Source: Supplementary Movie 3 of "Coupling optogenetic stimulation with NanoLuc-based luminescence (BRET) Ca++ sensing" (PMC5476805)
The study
The authors build CalfluxVTN, a genetically encoded calcium sensor that glows by itself (NanoLuc luciferase, calcium-binding troponin C, Venus), so calcium can be recorded in darkness without excitation light. They test it in cell lines, neurons and brain slices.

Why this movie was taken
To test the sensor in brain tissue. Mouse dorsal hippocampus was injected with AAV-CalfluxVTN; three weeks later, acute 300 µm coronal slices were imaged in flowing oxygenated ACSF with the luciferase substrate furimazine. The matching figure says the region is CA1/pyramidal layer. High-K+ (80 mM) ACSF is applied repeatedly to depolarize cells; the text "High K+" marks each addition, and the constant flow of standard ACSF washes it out. Single panel: yellow/blue emission ratio in the pseudocolour "fire" table; higher ratio means higher calcium. Background is set to black. 10x objective, 2x2 binning, acquired at 20 Hz; no clock is printed, and many file frames are duplicates. A white arrow (not explained) and a scale bar (length not stated for the movie) are drawn.

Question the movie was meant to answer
Does the calcium signal in the slice change with high K+, and if so where and for how long?

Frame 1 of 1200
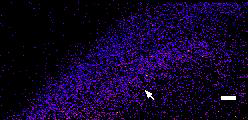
The CA1 neurons in this hippocampal slice are at rest, with low calcium, before any potassium has been added. Pyramidal cell bodies in CA1 pack into a curved sheet, with dendrites extending to either side. Each neuron normally keeps its interior negative through the potassium gradient across its membrane, while pumps and exchangers hold cytosolic calcium far below the level outside. Raising external K+ to 80 mM should collapse that gradient, depolarize the cells and open voltage-gated calcium channels; glutamate released by neighbours may add entry through NMDA receptors. Washout should let the cells repolarize and clear the calcium.

CalfluxVTN reports this through troponin C: calcium binding changes its shape so that NanoLuc passes more energy to Venus, raising the yellow/blue ratio.

The ratio is now low across a broad, curved swath of expressing tissue, with a slightly higher, diffuse band running through it that probably follows the pyramidal layer. Isolated high-ratio pixels are more likely photon noise from dim luminescence than active cells, and no individual cell can be resolved. The dark regions cannot be read as low calcium, since they were set to background and may simply lack enough sensor light.

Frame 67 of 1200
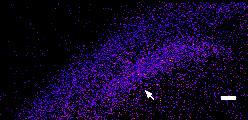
The neurons along the putative pyramidal layer seem to begin a modest, shared calcium rise late in this interval, while the tissue on either side stays near rest. The layer fluctuates around its resting ratio for most of the stretch, then stands out by frame 56 and remains a denser, more continuous band at frame 67. Its appearance as a coherent strip supports the earlier guess that it marks packed CA1 cell bodies, although cell type and single cells remain unresolved.

No High K+ label has appeared, so this movie does not tie the rise to added potassium. The neurons may be firing together spontaneously, admitting calcium through voltage-gated channels and, where glutamate is released, NMDA receptors; potassium arriving before its label is another possibility. The ratio colours barely shift at frame 67, where the band mainly fills in, so more sensor light passing the background cutoff could also contribute. The change is small and needs confirmation from what follows.

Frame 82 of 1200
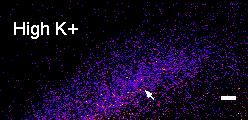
The CA1 neurons have kept a modest, shared calcium rise going since frame 67, and it was under way before the first High K+ label appeared. From frame 67 to frame 79 the putative pyramidal layer beside the arrow averages about a third to a half above its level in the first 50 frames, and the limb next to it is catching up, while the outer tissue does not change. This supports a rise in the cell-body layer. Because it precedes the label, potassium may already have been arriving, the neurons may have been firing together spontaneously, or improving focus may have sharpened the layer.

When the label appears, the expressing tissue shifts inward and its layers blur, probably because the added fluid moved the slice. The loss of signal from the outer tissue is therefore not evidence of falling calcium. The near limb, below the arrow, nevertheless keeps a raised ratio through the displacement. Bath potassium must still mix and diffuse between cells, so depolarization and opening of voltage-gated calcium channels may only be starting.

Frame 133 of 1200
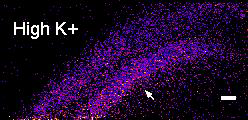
The CA1 neurons respond to the first potassium addition with a strong, fast calcium rise that begins in the near limb and then extends along the putative pyramidal layer. The slice is nearly back in place by about frame 87, and by frame 91 the near limb is already at more than twice its initial level. It peaks near frames 110-115. The stretch beside the arrow climbs more slowly to a similar level, and the far limb rises later and less. The outer tissue also rises, by about 40% by frame 133.

This order fits potassium reaching the near limb first and strongest as it mixes into the flowing ACSF. Depolarized pyramidal cells would open voltage-gated calcium channels, with NMDA receptors adding entry; in mouse cortical slices, local potassium likewise recruits both (PMC10408042). Excitation passing from cell to cell could contribute, but the response weakens with distance. The outer tissue may be stratum oriens, where basal dendrites would admit calcium too, or glia may contribute. Sharper focus may exaggerate the contrast, but the ratio itself rises well beyond the flicker.

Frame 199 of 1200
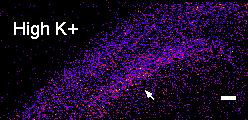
The CA1 neurons hold their calcium high until about frame 155 and then begin to recover while the High K+ label is still on, the first-responding cells leading. The near limb has lost half its rise by about frame 175. The neurons beside the arrow decline more slowly and are still well raised at frame 199, and the far limb stays close to the peak it reached only around frame 150. The layer therefore recovers in the same order in which it responded.

Potassium is probably being diluted by the flowing ACSF, reaching and leaving the near limb earliest. Inactivation of voltage-gated calcium channels would also limit entry, while plasma-membrane pumps and Na+/Ca2+ exchange clear what has come in; the movie cannot separate these. The outer tissue keeps its smaller elevation, perhaps because potassium leaves it slowly.

The layers lose some separation as sparse signal fills the gap between them. Less Venus light from recovering cells could do this, as could a small change of focus. Astrocyte swelling, known in CA1 at raised potassium (PMC9352931), is possible but not shown.

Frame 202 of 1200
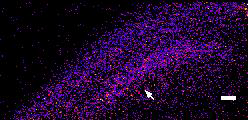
The CA1 neurons are still clearly above rest as the first High K+ label ends, and nothing changes abruptly in these few frames. The label is gone by frame 201. The putative pyramidal layer beside the arrow then averages about 60% above its level in the first 50 frames, the near limb about as much, the far limb more, and the outer tissue about 40%.

The cells are probably still depolarized by potassium held in the narrow spaces between them, which must diffuse out before the ACSF can carry it away. Some voltage-gated calcium channels would then stay open while extrusion works against them. The near limb had already lost much of its rise before the label went, so the label does not mark the end of exposure for every cell alike.

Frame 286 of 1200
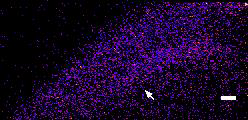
The CA1 neurons clear most of their potassium-evoked calcium over this interval, again in sequence along the putative pyramidal layer. The near limb is back at its starting level by about frame 250, the stretch beside the arrow falls most of the way by frame 286, and the far limb has lost about half its rise. No delayed second rise appears.

A smooth decline over tens of frames fits washout: as ACSF carries potassium away, neurons repolarize, voltage-gated calcium channels close, and pumps, Na+/Ca2+ exchange and stores lower cytosolic calcium. The far limb's lag suggests that potassium reached it later or leaves it more slowly.

The outer tissue falls only slightly and remains above its starting ratio. Its dendrites or glia may recover more slowly, but dim luminescence can also bias a ratio upward. The layer becomes patchier and merges with its surroundings, as expected when its cells emit less Venus light, although defocus may add to the blurring.

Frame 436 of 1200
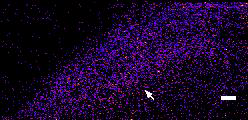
The CA1 neurons complete their recovery from the first addition and settle to a low calcium level, with no new High K+ label. The near limb has already stopped falling quickly, while the stretch beside the arrow reaches its starting level by about frame 360-400 and the far limb is close to its own by frame 436. Small ups and downs, such as the slightly higher level around frame 336, stay within the flicker and give no evidence of spontaneous bursts.

This is what neurons would show once repolarized, with most voltage-gated calcium channels closed and pumps and exchangers matching the small calcium leak. The return to baseline argues against lasting calcium overload.

The outer tissue is the exception: it stays about 30% above its first level throughout. Lingering calcium in dendrites or glia could explain this, as could a ratio biased by fading sensor light. The putative pyramidal layer is now only a faint, patchy strip, as it was before potassium, so its prominence went with the calcium response.

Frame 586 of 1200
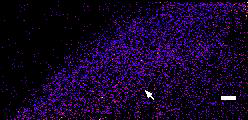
The CA1 tissue remains quiet, with no High K+ label and no calcium wave, while its ratio eases slowly lower everywhere. The putative pyramidal layer and the outer tissue each lose roughly a tenth of their level between frame 436 and frame 586. The layer ends slightly below where the movie began, and the outer tissue moves closer to its own starting level. The drift is small, but it is steady over many frames and so is not flicker.

The cells may still be removing a small residual calcium load through plasma-membrane pumps, Na+/Ca2+ exchange and uptake into stores, as ACSF restores normal external potassium. Falling sensor light is an equally good explanation for so uniform a change: a ratio should cancel even dimming, but near the background cutoff it may not do so perfectly. The expressing tissue still covers about the same area, so it has not lost its sensor light.

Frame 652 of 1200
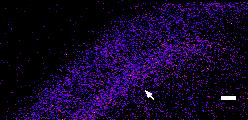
The CA1 neurons of the near limb and beside the arrow begin an abrupt calcium rise at the very end of this interval, after a long quiet stretch. The putative pyramidal layer stays low, patchy and merged with its surroundings until about frame 649. By frame 651-653 the near limb has doubled its averaged ratio and the stretch beside the arrow is about half as high again, while the far limb and outer tissue do not rise. The strip becomes dense and separate from its surroundings.

No High K+ label is showing, but the speed and the starting place match the response to the first addition. Potassium arriving slightly before its label is therefore more likely than a spontaneous burst; either would open voltage-gated calcium channels across the packed cell bodies. Part of the change is the strip filling in as more light passes the cutoff. A return to focus could contribute, although the ratio also increases where light was already detected.

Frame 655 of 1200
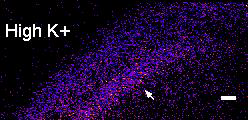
The CA1 neurons in one stretch of the putative pyramidal layer now appear to raise their calcium as the second High K+ label comes on. Beside the arrow and along the adjoining limb, the ratio shifts upward, with many more mid- and high-ratio pixels clustered in the strip. The outer tissue stays low, and the strip's far limb shows no matching rise. A change confined to one layer is hard to explain by photon noise or uniform dimming, so it strengthens the tentative rise at frame 652, although slice movement could still contribute.

Potassium has probably reached these cells first, or reached them at a higher concentration, depolarizing them enough to open voltage-gated calcium channels. Their dense packing and recurrent excitation could help recruit neighbours. The rise comes within three frames of the label, so the label probably does not mark the exact moment of potassium arrival. Whether it spreads or persists is not yet shown.

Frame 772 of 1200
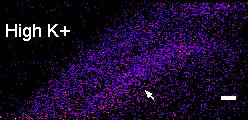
The CA1 neurons mount a clear calcium response to the second potassium addition, which spreads in order along the putative pyramidal layer and then starts to recede while the label is still on. The near limb peaks around frame 687 at more than three times its level before the rise, and the stretch beside the arrow peaks near frame 697 at about twice its own. The far limb starts late and climbs gradually to a smaller peak around frames 730-755. By frame 772 the near limb has lost just over half its rise, the arrow stretch less than half, and the far limb little.

This repeats the first response's order. A response that is delayed and weaker with distance fits potassium arriving first at the near limb and being diluted on its way; a self-renewing wave should keep its strength. Excitation between neighbours may still help.

The outer tissue next to the near limb also rises, whereas farther along it hardly changes. Exposure by position therefore matters, not only cell layer. The near limb's decline probably reflects dilution, with calcium-channel inactivation and extrusion possibly helping.

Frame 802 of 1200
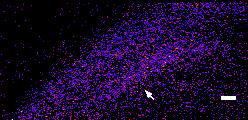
The CA1 neurons continue to lose calcium gradually as the second High K+ label ends, with the near limb leading. The near limb falls by roughly a quarter from frame 772 to frame 802, the stretch beside the arrow declines only slightly, and the far limb stays near its small, late peak. The remaining elevation has thus moved toward the arrow and far limb. The brighter clusters that come and go within the strip are flicker on this slow decline.

As ACSF clears potassium from the cells it reached first, their voltage-gated calcium channels should close and extrusion should overtake entry. Cells farther along are probably still partly depolarized by potassium that came later or lingers between them.

The label disappears at frame 801 without any step in the ratio. The tissue's own exposure is therefore smoother than the label, and recovery in the near limb had begun well before it went.

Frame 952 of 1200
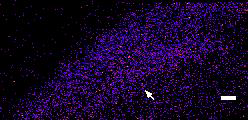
The CA1 neurons return to resting calcium after the second addition, and the sequence of recovery again runs along the putative pyramidal layer. The near limb is down to its earlier resting level by about frame 900, the stretch beside the arrow reaches nearly its own by frame 952, and the far limb is close behind. No new label appears, and the brief local high ratios along the way are flicker.

A slow decline fits potassium leaving the narrow spaces between cells and being carried off by the flowing ACSF. As the neurons repolarize, their voltage-gated calcium channels should close, letting pumps, Na+/Ca2+ exchange and stores clear the remaining calcium. This second full recovery shows that the response is reversible in the tissue and argues against lasting calcium overload.

The outer tissue behaves differently: its ratio rises slightly, is highest around frames 830-900, after the layer has passed its peak, and then eases. Late potassium reaching dendrites or glia could do this, but the shift is small.

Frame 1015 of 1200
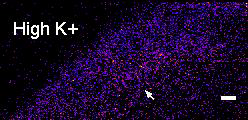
The CA1 neurons are at rest, and at frame 1015 they have not yet responded to the third potassium addition. Averaged along the putative pyramidal layer, the ratio is flat from frame 952 onward. The slightly brighter stretches seen around frames 963-973 and at frame 1015 itself stay within the frame-to-frame flicker, so they are not evidence of spontaneous firing or of an early response. The strip is as faint and patchy as before the second addition.

Stable low calcium means that the neurons have repolarized, with entry through voltage-gated channels small enough for pumps and exchangers to match. The tissue has therefore recovered enough from two potassium exposures to be tested again. Potassium now being added must still mix into the bath and diffuse between the cells, so a short delay is expected even where it arrives first.

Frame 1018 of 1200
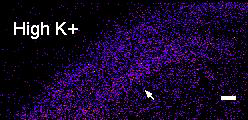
The CA1 neurons of the near limb start their calcium rise within a few frames of the third High K+ label. At frame 1015 the putative pyramidal layer is still at rest; by frame 1017 the near limb's averaged ratio has risen by roughly 70%, well outside its flicker. The stretch beside the arrow is only slightly higher, and the far limb and outer tissue have not moved.

Most of this first step is signal filling in along the near limb, while the ratio where light was already detected has barely shifted. The neurons may be admitting their first calcium, which would raise Venus light above the cutoff, or fluid addition may have brought the layer into better focus. The place and abruptness match the start of the second response, so early depolarization of the cells that potassium reaches first is the more likely reading, but a larger shift in the ratio itself is needed to secure it.

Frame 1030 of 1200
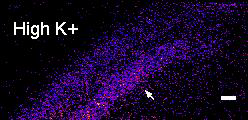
The CA1 neurons in the near limb and beside the arrow raise their calcium strongly in response to the third potassium addition. The near limb reaches over three times its resting level by about frame 1030, and the stretch beside the arrow nearly doubles, with the ratio itself now clearly higher as well as the strip denser. The far limb and most of the outer tissue stay at rest, although the outer tissue next to the near limb rises too.

This repeats the place and time course of the second response, which makes noise or chance movement an unlikely cause. Potassium is probably depolarizing the cells it reaches first enough to hold voltage-gated calcium channels open, with glutamate from neighbours possibly adding NMDA-receptor entry. The near limb may simply lie where fresh bath solution arrives, or hold more sensor-rich neurons.

The tissue on the strip's inner side thins as the strip sharpens, so refocusing or the background cutoff may exaggerate the contrast.

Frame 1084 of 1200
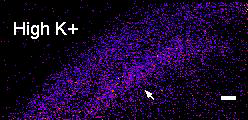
The CA1 neurons carry the third calcium response along the putative pyramidal layer, with the near limb peaking first and then receding while the far limb is still rising. The near limb is highest around frame 1040 and has lost over a third of its rise by frame 1084. The stretch beside the arrow peaks slightly later and has lost only a little. The far limb climbs gradually, to about a third above its resting level by frame 1084.

The same delayed and weakening sequence was seen in the second response, so it probably reflects how potassium travels across this slice rather than chance. The near limb's peak is somewhat lower than before. Less potassium may have arrived, or repeated depolarization may have left calcium channels less available; the movie does not tell these apart.

The near limb's decline while the label is on fits dilution by flowing ACSF, helped perhaps by channel inactivation and calcium extrusion. The strip also becomes less sharply separated as it fades, and defocus may contribute to that.

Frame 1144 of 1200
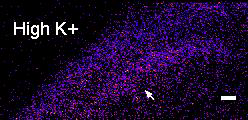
The CA1 neurons continue to lose calcium from the near limb outward under the third High K+ label, while the far limb holds its small, late elevation. The near limb drops from about half of its peak rise to about a quarter between frames 1084 and 1144. The stretch beside the arrow declines more slowly, to a little under half of its rise. The far limb stays level, and the outer tissue does not change much.

The remaining elevation is therefore shifting along the putative pyramidal layer as it shrinks, just as in the second response. Cells reached first by potassium are probably repolarizing first as ACSF dilutes it, and pumps and exchangers can then overtake calcium entry. Cells toward the far limb should still be partly depolarized.

Patches that brighten and dim from frame to frame are flicker on this decline. As the cells emit less Venus light, the strip grows sparser and merges with the outer tissue.

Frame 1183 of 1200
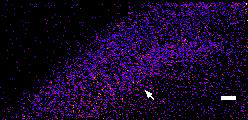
The CA1 neurons reach the end of the third High K+ label still partly raised, now mainly from beside the arrow into the far limb. The near limb continues its slow fall and by frames 1172-1181 is only modestly above rest. The stretch beside the arrow stays about a third above its resting level, and the far limb a little less. This order matches the end of the second label, when the elevation had also moved away from the cells that responded first.

The far-limb neurons probably received potassium later and are still somewhat depolarized, with some voltage-gated calcium channels open, while near-limb cells have largely repolarized. Recovery is thus under way before the label goes, although it is not complete.

At frame 1183 the label is gone with no step in the layer as a whole. The scattered high ratios in the near limb are no more than flicker in dim sensor light, not renewed calcium entry.

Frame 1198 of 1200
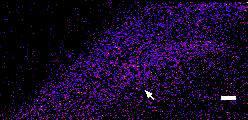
The CA1 neurons are part-way back to rest as the movie ends, with the near limb almost recovered and a small calcium elevation left beside the arrow and in the far limb. In the last frames the near limb averages slightly above its resting level, while the other two stretches remain about a quarter above theirs. The movie stops too soon after the third label to show whether they return fully.

Potassium leaving slowly from between the cells would keep these later-reached neurons partly depolarized, as after the second addition. Taken together, all three additions raised calcium in the putative pyramidal layer. Each response began in the near limb, reached the far limb later and weaker, and receded in the same order, starting while the label was still on. The first reached the highest level and included most of the outer tissue. The first two were followed to recovery, so the tissue's calcium handling survived repeated depolarization.

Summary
CA1 neurons keep cytosolic calcium low while the potassium gradient holds them polarized. High external K+ should depolarize them and open voltage-gated calcium channels. Calcium binding to troponin C then raises the CalfluxVTN ratio, and washout should let pumps and exchangers reverse this. With no clock, I time events by file frame.

All three labelled additions (about 81-200, 655-800 and 1015-1180) raise calcium in the putative pyramidal layer. Each rise starts in the near limb, appears beside the arrow almost at once, and extends into the far limb later and weaker. Near-limb peaks come at about frames 113, 687 and 1039, each lower than the last; far-limb peaks come at about 151, 730-755 and after 1079. Recovery follows the same order and starts while the label is on. The layer returns to rest by about frames 360-436 and 900-952; the third recovery is cut off. No single cell was resolved.

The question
Yes: calcium rises reversibly with each high-K+ addition. It is strongest in the near limb, at two to three times the resting displayed ratio, then beside the arrow, then in the far limb. The first response reaches the highest level and includes most of the outer tissue. Later ones raise the outer tissue mainly next to the near limb. In the near limb half of the rise is gone 75-100 frames after the label appears; beside the arrow it takes about 125-145 frames, and in the far limb about 200. The displayed ratio is not calibrated to calcium, and part of each change is signal filling in above the background cutoff. Slice displacement at frame 81 and possible refocusing limit exact onset and size. The ratio increase where light was already detected, its repetition and its order make noise or movement alone unlikely.

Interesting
First, each response runs in order along the layer and fades with distance. Spreading depolarization in mouse slices also travels along the pyramidal layer, from CA3 to CA1 (PMC8663723), but a self-renewing wave should keep its strength. A potassium front carried by the bath is therefore my preferred cause, with moderate confidence. Reversing the flow, with a potassium electrode and DC recording, would test it.

Second, the layer beside the arrow rises from about frame 56, well before the first label, and the second rise starts at frame 651, just before its label. Early potassium arrival, spontaneous shared firing or focus change could explain this. Confidence is low. A logged valve signal and field recording would separate them, and tetrodotoxin would test dependence on firing.

Third, the outer tissue responds broadly only to the first addition and then stays above its starting ratio for hundreds of frames. Dendrites or glia may clear calcium slowly, potassium may have penetrated differently, or dim light may bias the ratio. Confidence is low to moderate. Cell-type-specific sensors and a calcium-insensitive NanoLuc-Venus control would test this. The falling peaks could likewise reflect calcium-channel inactivation, less potassium or fading furimazine.

